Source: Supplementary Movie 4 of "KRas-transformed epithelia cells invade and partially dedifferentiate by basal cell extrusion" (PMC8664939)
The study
The authors express the oncogene KRasV12 in scattered cells of the outer epidermal layer (periderm) of transparent zebrafish embryos, using the krt4 promoter, and film the living, anaesthetised embryos by confocal microscopy to follow what becomes of these cells. EGFP-CAAX is the control in the study.

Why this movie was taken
It follows a group (mass) of KRasV12-expressing cells and its surroundings over many hours. Green is EGFP marking the KRasV12 cells; whether EGFP is tethered directly to KRasV12 or made as a separate protein is not stated for this movie. Magenta outlines surrounding epidermal cells; it is probably the periderm Lifeact-mCherry actin reporter used elsewhere in the paper, but this is not stated. Single panel. The printed clock (hh:mm:ss) runs from 00:00:00 to 18:42:00, which over 375 frames is about 3 min per frame. Embryo age, p53 status and scale are not given. A white arrowhead added by the authors marks a cell in at least the last frame.

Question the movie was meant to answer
What do the green cells in and around the mass do over time, and does their position relative to the magenta layer change?

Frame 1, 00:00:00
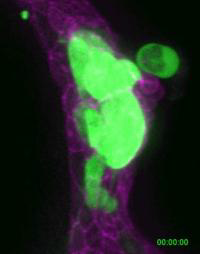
The periderm is the flat outer sheet of the embryonic zebrafish epidermis, normally one cell thick, with actin-supported junctions sealing its polygonal cells above the basal keratinocytes. KRasV12 is locked in its GTP-bound state, so cells expressing it signal for growth and cytoskeletal change without the usual off-switch. In other epithelia, such cells surrounded by normal neighbours may be squeezed out apically, persist and pile up, or leave basally into the tissue. The movie tests which of these happens here.

The KRasV12 cells have already lost the flat periderm form: they make a thick, two-lobed mass, while the surrounding epidermis keeps its network of cell outlines, probably cortical actin. A pale seam between the lobes suggests a cell boundary, but saturated EGFP hides how many cells are inside. Beside the mass, a large rounded EGFP cell with a dim interior region protrudes beyond the outlined tissue, next to a bulge of the epidermal marker. It may be extruding apically, though contact could remain. At the other end, a chain of smaller, dimmer rounded cells lies within the tissue outline. They could be deeper cells that left the mass or separate expressing cells; one view without depth cannot tell whether they lie below the periderm.

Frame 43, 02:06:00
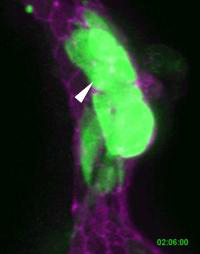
The rounded KRasV12 cell outside the tissue has probably died by membrane rupture. It keeps its EGFP until 00:33, then fades within about nine minutes to a faint ghost of the same size in the same place, while neighbouring cells stay bright. Loss this sudden suggests soluble EGFP leaking out; bleaching or a focus shift would be unlikely to spare its neighbours. This strengthens the idea that the cell was being extruded apically, although its exit was not filmed. Next to it, a rounded body filled with epidermal marker swells outward by about 00:45, and its outer part vanishes between 01:45 and 02:06, so a marker-expressing neighbour may be shedding material or dying too.

The mass survives and remodels. Its outward bulge shrinks as a small EGFP body pinches off between 01:12 and 01:24; the body is gone by 01:39, perhaps a shed fragment. Epidermal marker now sits at both ends of the seam between lobes, consistent with a cell boundary there; the cell the authors mark beside it has not separated.

The dimmer cells are not static: within tens of minutes they spread, sprout processes and become spindle-shaped alongside the mass, suggesting active, motile cytoskeletons. Whether they lie below the periderm remains unresolved.

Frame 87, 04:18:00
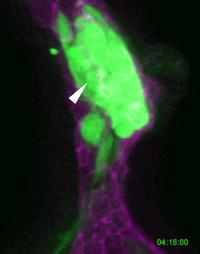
The KRasV12 mass reorganises rather than dispersing. Its two lobes and seam persist until 03:18, but by 03:27 the seam is gone: a continuous strip runs along the outer side, with a column of rounded lobes, including the cell the authors mark, on the inner side. Cells probably slid past one another from end-to-end to side-by-side within about ten minutes, though release of a constricting epidermal fold could also erase the seam. The outward bulge flattens at the same time, with epidermal marker still bordering it, so the mass as a whole is not being shed.

Beside the mass, a dimmer cell at its upper flank draws out into a spindle by 03:12, with a gap opening between them, then lies against the mass again. The lower spindle stays elongated until about 03:50, then shortens into a smooth ball by 04:09, which persists at 04:18 while its neighbour remains elongated. Retraction of adhesions and cortical tension probably drive this; mitotic rounding, an amoeboid switch or early death are all possible. Depth remains unresolved.

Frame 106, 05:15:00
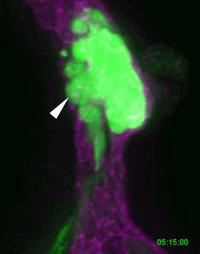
The KRasV12 cells along one flank of the mass are rounding up and bulging out of the tissue, while the bright strip stays compact. At 04:18 this flank is smooth and bordered by epidermal marker. By 04:36 its cells swell outward, and by 04:48 they are separate lobes with dim interior spots, perhaps nuclei or vacuoles, projecting past the tissue outline with little marker over them. I earlier called this the inner side; it now looks like the opposite free edge. Rising cortical tension and weakened adhesion would fit, possibly as early apical extrusion, but the lobes, including the marked cell, remain attached.

The upper spindle shortens by 04:36, and a rounded cell later sits near its place, probably the same cell. The lower ball stays undivided, making mitosis less likely, then dims against the marked cell by 05:15. An EGFP body outside at 04:48 has almost vanished by 04:57, probably a shed fragment. The tapered cell below keeps its spindle form, so rounding is selective.

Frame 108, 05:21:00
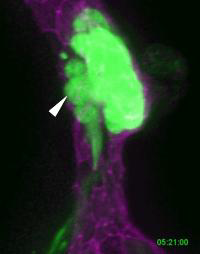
The rounded KRasV12 cells on the free flank are becoming more distinct from the bright mass, though none has left. By 05:21 a cleft has opened between the mass and the uppermost lobe of this column, which is now nearly spherical. The lobe still touches the marked cell, which remains joined to the mass. Cortical contraction and loss of cell–cell adhesion could produce this within six minutes, as could slight tilting that uncovers an existing gap. The small EGFP body beside the column persists, and faint epidermal marker around it means it may not be fully outside the tissue.

At the upper end, the rounded cell has settled back against the mass, so its separation was partial. The spindle below keeps its taper, again showing selective rounding. The abrupt two-lobed, spindle-rich arrangement at 05:18 is not a shape change: that image repeats the cells as they were at 03:18, with most of the epidermal marker missing, so it carries no information about 05:18.

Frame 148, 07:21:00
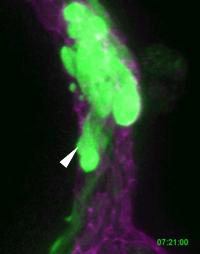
The KRasV12 cell the authors mark is leaving the mass along the tissue rather than being shed outward, which weakens my earlier suggestion of early apical extrusion. It stays broadly attached until 06:00. By 06:21 a speckled lobe and a brighter body beside it are separating at the lower flank; by 07:00 they have become one elongated cell, or one now hides the other. At 07:21 this cell has a rounded front facing away from the mass and a thin tail pointing back to it, within the epidermal outline. This suggests active migration, probably amoeboid, with contractility retracting the rear. Neighbours could also push it, and its depth is unresolved.

The spindle cell below rounds by 06:21, tapers again by 06:42, then lies beside the marked cell, so its shape change is reversible. The mass loosens and lengthens: its lower end becomes a distinct lobe, and a rounded cell at the top detaches by 06:21 but has rejoined by 07:00. Small EGFP fragments by the free flank probably reflect blebbing or local damage.

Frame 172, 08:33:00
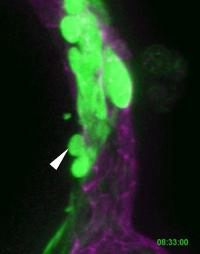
The marked KRasV12 cell now looks like one of a pair. From 07:57 a cleft deepens across the elongated body, and by 08:33 a dimmer rounded cell, bulging at the tissue edge, sits against a brighter one. Two bodies were seen here at 06:21 and they differ in EGFP, so overlapping cells sliding apart and rounding fits better than division, though division or fragmentation remains possible. The "tail" I took for a retracting rear now looks like at least partly a separate, dim, flattened cell bridging to the mass, which weakens my amoeboid reading. The pair advances little.

The mass is partitioning and lengthening along the tissue, and its upper part extends beyond the field of view. Epidermal marker appears between its smooth ovoid lobe and the rest by 07:45 and forms a nearly continuous line by 08:21, suggesting a cell boundary or an intervening epidermal edge under tension. The lobe shifts toward the upper end by about half a cell diameter or slightly more, but the flanking epidermis moves nearly as far the same way, so the lobe is probably carried with the tissue rather than crawling. The remaining cells narrow and stretch. One flank cell near the top rounds up but stays attached. Relative depth remains unresolved.

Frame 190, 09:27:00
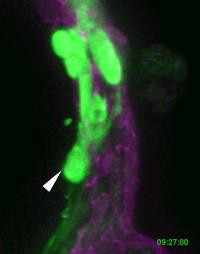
The KRasV12 mass is now splitting, with its cells moving in opposite directions. The smooth ovoid lobe slides toward the upper end while the rounded flank cell descends to meet its neighbour, so whole-tissue drift cannot explain it. A spot of epidermal marker appears between them by 08:42, widens into a wedge by 09:00, and by 09:27 a cleft runs most of the lobe's length. This could be surrounding epidermis entering the gap or simply being uncovered. The cells left behind are drawn into a narrow strand beside a cell with a dim round interior, perhaps a vacuole or nucleus. Faint EGFP trails below the lobe, possibly a retraction fibre or a thin cell.

The marked cell slides beside its brighter partner by 09:00, and from 09:18 the two appear as one ovoid body. This reversibility favours overlapping cells over division, though fusion is not excluded. The pair remains tethered to the mass and its leading end barely advances; its depth relative to the periderm is unresolved.

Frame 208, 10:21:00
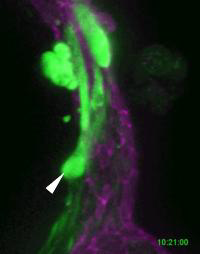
The KRasV12 mass has resolved into cells in opposite states: a rounded cluster pushing out of the tissue and elongated cells stretched along it. The free-flank cells pull away from the strand from their upper end, and by 10:03 they form a knobbly cluster joined to it mainly at its lower end. Loss of adhesion with cortical contraction probably drives this, and the small knobs could be blebs or early apoptotic fragments. The retained EGFP argues against membrane rupture. This revives apical extrusion for these cells, though tissue shifting the same way exaggerates their outward movement.

The ovoid lobe keeps moving toward the upper end, and epidermal marker now fills the whole cleft as a band. The cell with the dim interior holds its shape until about 09:54, then extends a process toward the lobe and becomes a spindle by 10:21, so it is alive and motile. The marked end rounds up without advancing, while the material behind it narrows into the strand, perhaps its partner stretching. Its depth remains unresolved.

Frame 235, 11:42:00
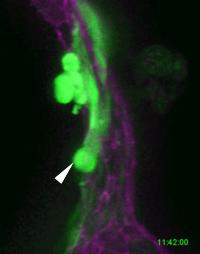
The rounded KRasV12 cluster on the free flank is not completing its exit. Its lobes resolve into smoother, separate spheres by 11:15, while it slides down the strand and settles back against it. The upper knob persists for over an hour, too long for an ordinary bleb, so it is probably a small rounded cell or a large fragment; retained EGFP argues against rupture. The loose EGFP debris ends up against the cluster's lower edge, perhaps adhering to it.

The cluster and the marked cell draw closer as the strand shortens, probably through contraction, although tissue bending may contribute. The marked cell becomes nearly spherical by 11:00 but keeps its broad neck and does not migrate away.

Across the band of epidermal marker, the spindle cell moves toward the ovoid lobe, its trailing end withdrawing until their signals merge by 11:42. The lobe turns dim and blurred, so it may have flattened or left the focal plane; this is not clear evidence of death or inward movement.

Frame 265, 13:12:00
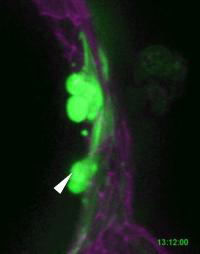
The marked KRasV12 cell is now separating from the strand, as part of a small group rather than alone. Until 11:57 a broad, dim neck holds it. At 12:12 a body with a dim round interior, perhaps a nucleus or vacuole, appears in that neck and draws in behind the marked cell. By 12:42 the pair is lobed, and by 13:12 only a thin tether links it to the strand. Neck contraction and loss of adhesion probably drive this; retained EGFP argues against lysis, though lobing could be early apoptosis. The group advances along the tissue edge while the epidermal junctions beyond stay put, so my "does not migrate away" no longer holds, although pushing or tissue strain could contribute.

The flank cluster slides the same way, its upper knob sinking into it by 13:12 as a long tapered process is exposed behind. Its debris rounds up and separates, so adhesion was loose.

Across the epidermal band, a slim spindle re-emerges as the ovoid lobe fades to haze, so their merger was probably overlap. Depth remains unresolved.

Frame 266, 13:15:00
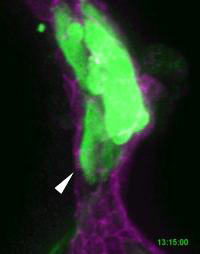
The KRasV12 cells did not remake themselves in these three minutes. The rounded flank cluster, the strand and the marked group are all replaced at once by a large compact mass with tapered, dimmer cells beside it, and the surrounding epidermal contour changes too. This is the arrangement the same cells had at 03:27, down to the loose EGFP body beside the mass and the epidermal outlines, so an earlier image has been repeated here under a later clock.

The frame therefore says nothing about the cells at 13:15. It is no evidence that a substantial mass persists at another depth, that the marked cell died or left, or that the ovoid lobe faded only by leaving focus. The arrowhead falls where the marked group was at 13:12 and points to no matching cell in this older image. My reading that the mass has resolved into a rounded cluster, a strand and a small marked group still rests on the frames up to 13:12.

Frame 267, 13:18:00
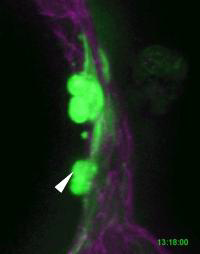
The KRasV12 cells are in the arrangement they had at 13:12, as expected if the compact mass at 13:15 was only a repeat of the 03:27 image. It gives no evidence for a hidden mass, and my earlier reading that the mass resolved into small groups stands for this view.

The marked group is still lobed and bright, which argues against lysis. It sits at the tissue edge where the strand narrows and fades, with little bright connection left, so its separation is probably continuing, though a thin, dim tether could remain. The flank cluster keeps its smooth, rounded lobes on the strand, its tapered process trailing behind. Across the epidermal band, the slim spindle persists. Whether any of these cells lie below the periderm remains unresolved.

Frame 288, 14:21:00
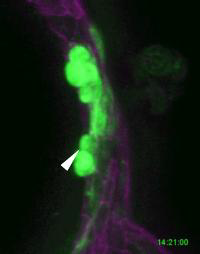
The KRasV12 flank cluster reverses direction and climbs the strand toward the upper end. Its tapered process shortens until about 13:48 as the upper lobe advances. That lobe pulls away as a sphere by 14:00, and the lower one then catches up, leaving a small rounded body below, probably uncovered as they moved. This resembles traction through an anchored process followed by contraction behind, although surrounding tissue shifts slightly the same way.

The marked group resolves into two smooth, unequal bodies: the upper narrows and dims while the lower rounds up, with a clear cleft by 14:12. Overlapping cells sliding apart fits best; their smooth outlines and retained EGFP weaken early apoptosis, without excluding it or unequal division. The pair now sits against the strand's thickened lower end, so my expectation of continuing separation was wrong.

The EGFP debris meets the strand by about 13:48 and is no longer distinct by 14:21; adhesion, uptake or concealment could explain this. Across the epidermal band, the spindle shifts upward. Depth remains unresolved.

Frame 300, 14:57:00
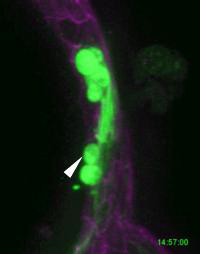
The rounded KRasV12 cluster now looks less like cells on their way out apically. At 14:21 it bulged bare from the free edge, but by 14:57 faint epidermal marker borders its outer side. It may have settled beneath or between surrounding cells, although the tissue shifts the same way and depth is unresolved. Its cells also change places: the large lobe slides down until about 14:39, nearly hiding the small body below, then climbs past the upper lobe by 14:51. This uncovers a smooth sphere and a cell with a dim interior. Weak adhesion and cortical contraction would permit such sliding, though bending tissue could change the overlap.

The strand narrows after 14:45, probably by stretching or rotating, and a small gap opens before the marked pair. The pair's upper cell rounds up, and both retain EGFP, arguing against lysis. At 14:24 a string of EGFP particles appears suddenly at the tissue edge beyond the pair; most are gone within minutes, and one fragment lies near the pair's far cell from 14:27, fading and returning before it is distinct again from about 14:48. This debris probably came from elsewhere or from a local break-up, since the pair loses no obvious volume. Across the epidermal band, the spindle fades, perhaps out of focus.

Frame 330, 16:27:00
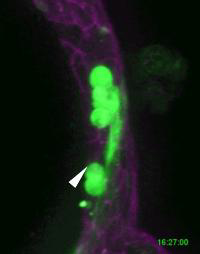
The rounded KRasV12 cluster moves further inside the tissue outline, weakening the case for apical extrusion. Its large sphere climbs slightly until about 15:27, then the cells slide past one another into a column beside the strand. After 15:57 the column descends further than the nearby epidermal outlines, so drift explains only part of it. By 16:27 epidermal marker runs along both flanks, with a gap on the free side. Low adhesion and cortical contraction probably permit the rearrangement; squeezing by the surrounding tissue could also drive it. Without depth, this is not proof of basal entry.

The marked pair compacts into almost one body by 15:42 and is two-lobed again by 15:57, once more favouring overlap over fusion or division. The strand reaches toward it, then tapers to a point beside it, so the connection is at most slight. An EGFP fragment touches the pair at 15:12, then lies apart among new specks, suggesting shedding or break-up, while retained EGFP argues against lysis. A small EGFP body reappears beyond the cluster, possibly the faded spindle.

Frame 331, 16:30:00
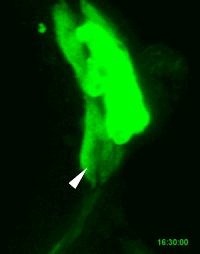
The KRasV12 cells did not rebuild themselves in these three minutes. The column of rounded cells, the tapering strand and the marked pair are all replaced at once by one large, saturated mass flanked by dimmer, elongated cells. This is the EGFP pattern the cells had at 03:30, including the loose body beside the mass and the long, thin process below, so the earlier image has been repeated under a later clock. The epidermal marker also vanishes everywhere. Simultaneous loss of actin or junctions across the surrounding epidermis is implausible, so the marker is simply absent from this image.

Like the isolated view at 13:15, which repeated 03:27, it tells nothing about the cells at 16:30. It is not evidence for a larger group with flattened cells at another depth, and it cannot show whether any cell lies below the periderm. The arrowhead now falls on a dim, elongated cell from that earlier time, so the frame does not show that the marked pair spread, died or left. My reading at 16:27 is unchanged.

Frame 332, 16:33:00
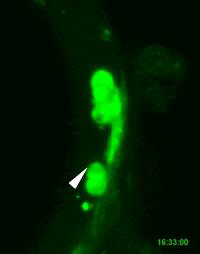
The KRasV12 cells are in their 16:27 arrangement, as expected if the saturated mass at 16:30 was a repeat of the 03:30 image. The rounded cells again form a column beside the strand, including a lower one with a dim interior (nucleus or vacuole). The strand still tapers to a point beside the marked pair. That pair remains two-lobed and bright, arguing against lysis, and the rounded EGFP fragment with its specks lies just beyond it.

Faint, slender EGFP streaks run along the tissue beside the strand and below the pair. They may be thin cells or processes mostly out of focus, or weak background in the tissue; the long process in the 16:30 image belongs to a much earlier time and does not support them.

The epidermal marker is still missing throughout. With the KRasV12 cells otherwise unchanged, a lost channel is likelier than lost actin or junctions, so this frame cannot show whether any cell lies inside or below the periderm.

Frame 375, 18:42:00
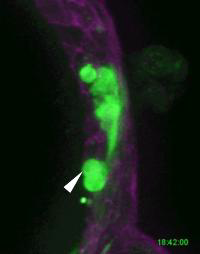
The KRasV12 cells end the movie with bright EGFP and still rearranging, with no sign that the remaining group is being shed. A small sphere separates from the top of the cluster by 17:03, overlaps a larger rounded cell by about 17:33, then shifts sideways to the tissue edge by 18:42. The larger cell is uneven in outline at 17:15, round from about 17:30 to 18:00 and irregular again by 18:09, so rounding remains reversible; weak adhesion and changing cortical tension probably permit this. A small EGFP fragment lies beside the cluster at 18:09 and one sits against the sphere by 18:18, so a knob there is probably loose debris rather than a bleb.

The marked pair keeps its EGFP and place, becoming more compact by 18:42, again favouring overlapping cells over division. The strand tapers toward it, with at most a slight connection, while its debris persists. The pair has thus left the mass along the tissue by a few cell diameters, without further migration in this interval.

The epidermal marker is back by 16:36 with its network largely unchanged, confirming a lost channel. It surrounds much of the group, but the sphere and marked pair sit at the edge, so basal entry beneath the periderm remains possible but unproven.

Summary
The periderm is the outer epidermal sheet, held together by cell junctions and cortical actin. KRasV12 keeps Ras signalling on, which can alter growth, adhesion and contractility. At 00:00 the expressing cells already form a thick mass, with a rounded cell outside the tissue. That cell loses its EGFP between 00:33 and 00:42, probably by membrane rupture; a small EGFP body then pinches off the mass, and a rounded body of epidermal marker beside it vanishes by 02:06. The mass then reorganises: its seam disappears between 03:18 and 03:27, and flank cells round up and bulge outward by 04:48. The marked cell separates partly along the tissue from 06:21 to 07:21. By 10:21 the mass has split into a protruding cluster, a stretched strand and an ovoid lobe beyond a band of epidermal marker. The marked group separates further by 13:12. From 14:57 to 16:27 the cluster becomes bordered by epidermal marker instead of being shed. At 18:42 bright cells remain, and the marked pair sits apart. Low adhesion and changing contractility probably drive this; the flanking epidermis also slides by about two cell diameters between 05:15 and 14:00, so tissue movement contributes.

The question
The movie answers partly. The KRasV12 mass clearly loosens and partitions in this view (00:00, 07:21, 10:21, 11:42), and marked cells separate along the tissue, with at most a slight connection at the end (13:12, 14:57, 18:42). The marked cell moves about three to four cell diameters along the tissue between 05:15 and 09:27, while the epidermal outlines beyond it barely shift, so this is not drift; pushing or stretching of its neighbours could contribute. It makes little net progress afterwards, so sustained migration is not shown. One cell outside the tissue probably died (00:33–00:42). The flank cluster moves from bare protrusion at 11:42 to lying mostly within the epidermal outline by 16:27, which is compatible with basal entry. However, a single view without depth cannot separate entry beneath the periderm from overlap, tilt or loss of focus. The isolated views at 05:18, 13:15 and 16:30 repeat images from 03:18, 03:27 and 03:30, so they are no evidence for a hidden mass.

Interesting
Rounding is selective and reversible: spindle cells become round and elongate again (06:21–07:21), while neighbours keep their shape. This could reflect switching between adhesive and contractile states. I am confident of the shape changes, not the cause. Imaging myosin and E-cadherin, with acute ROCK inhibition, would test it.

The cell outside leaves a ghost that stays in place to 18:42 while the tissue moves, suggesting a corpse held in the mounting medium rather than attached. Rupture is likely; the death pathway is unknown. A membrane-impermeant dye with a caspase reporter would distinguish lysis from apoptosis.

The EGFP-bright area at 18:42 is only about one third of that at 00:00, though only one sudden loss of a whole EGFP cell was evident. Part of the mass extends out of the field between about 06:20 and 09:30, and the ovoid lobe fades to haze, so cells could have left the view, spread, changed depth, died or lost expression; I am confident only of the decline in this view. Three-dimensional tracking with a nuclear label, a basal-layer marker and EGFP-CAAX controls would tell these apart.

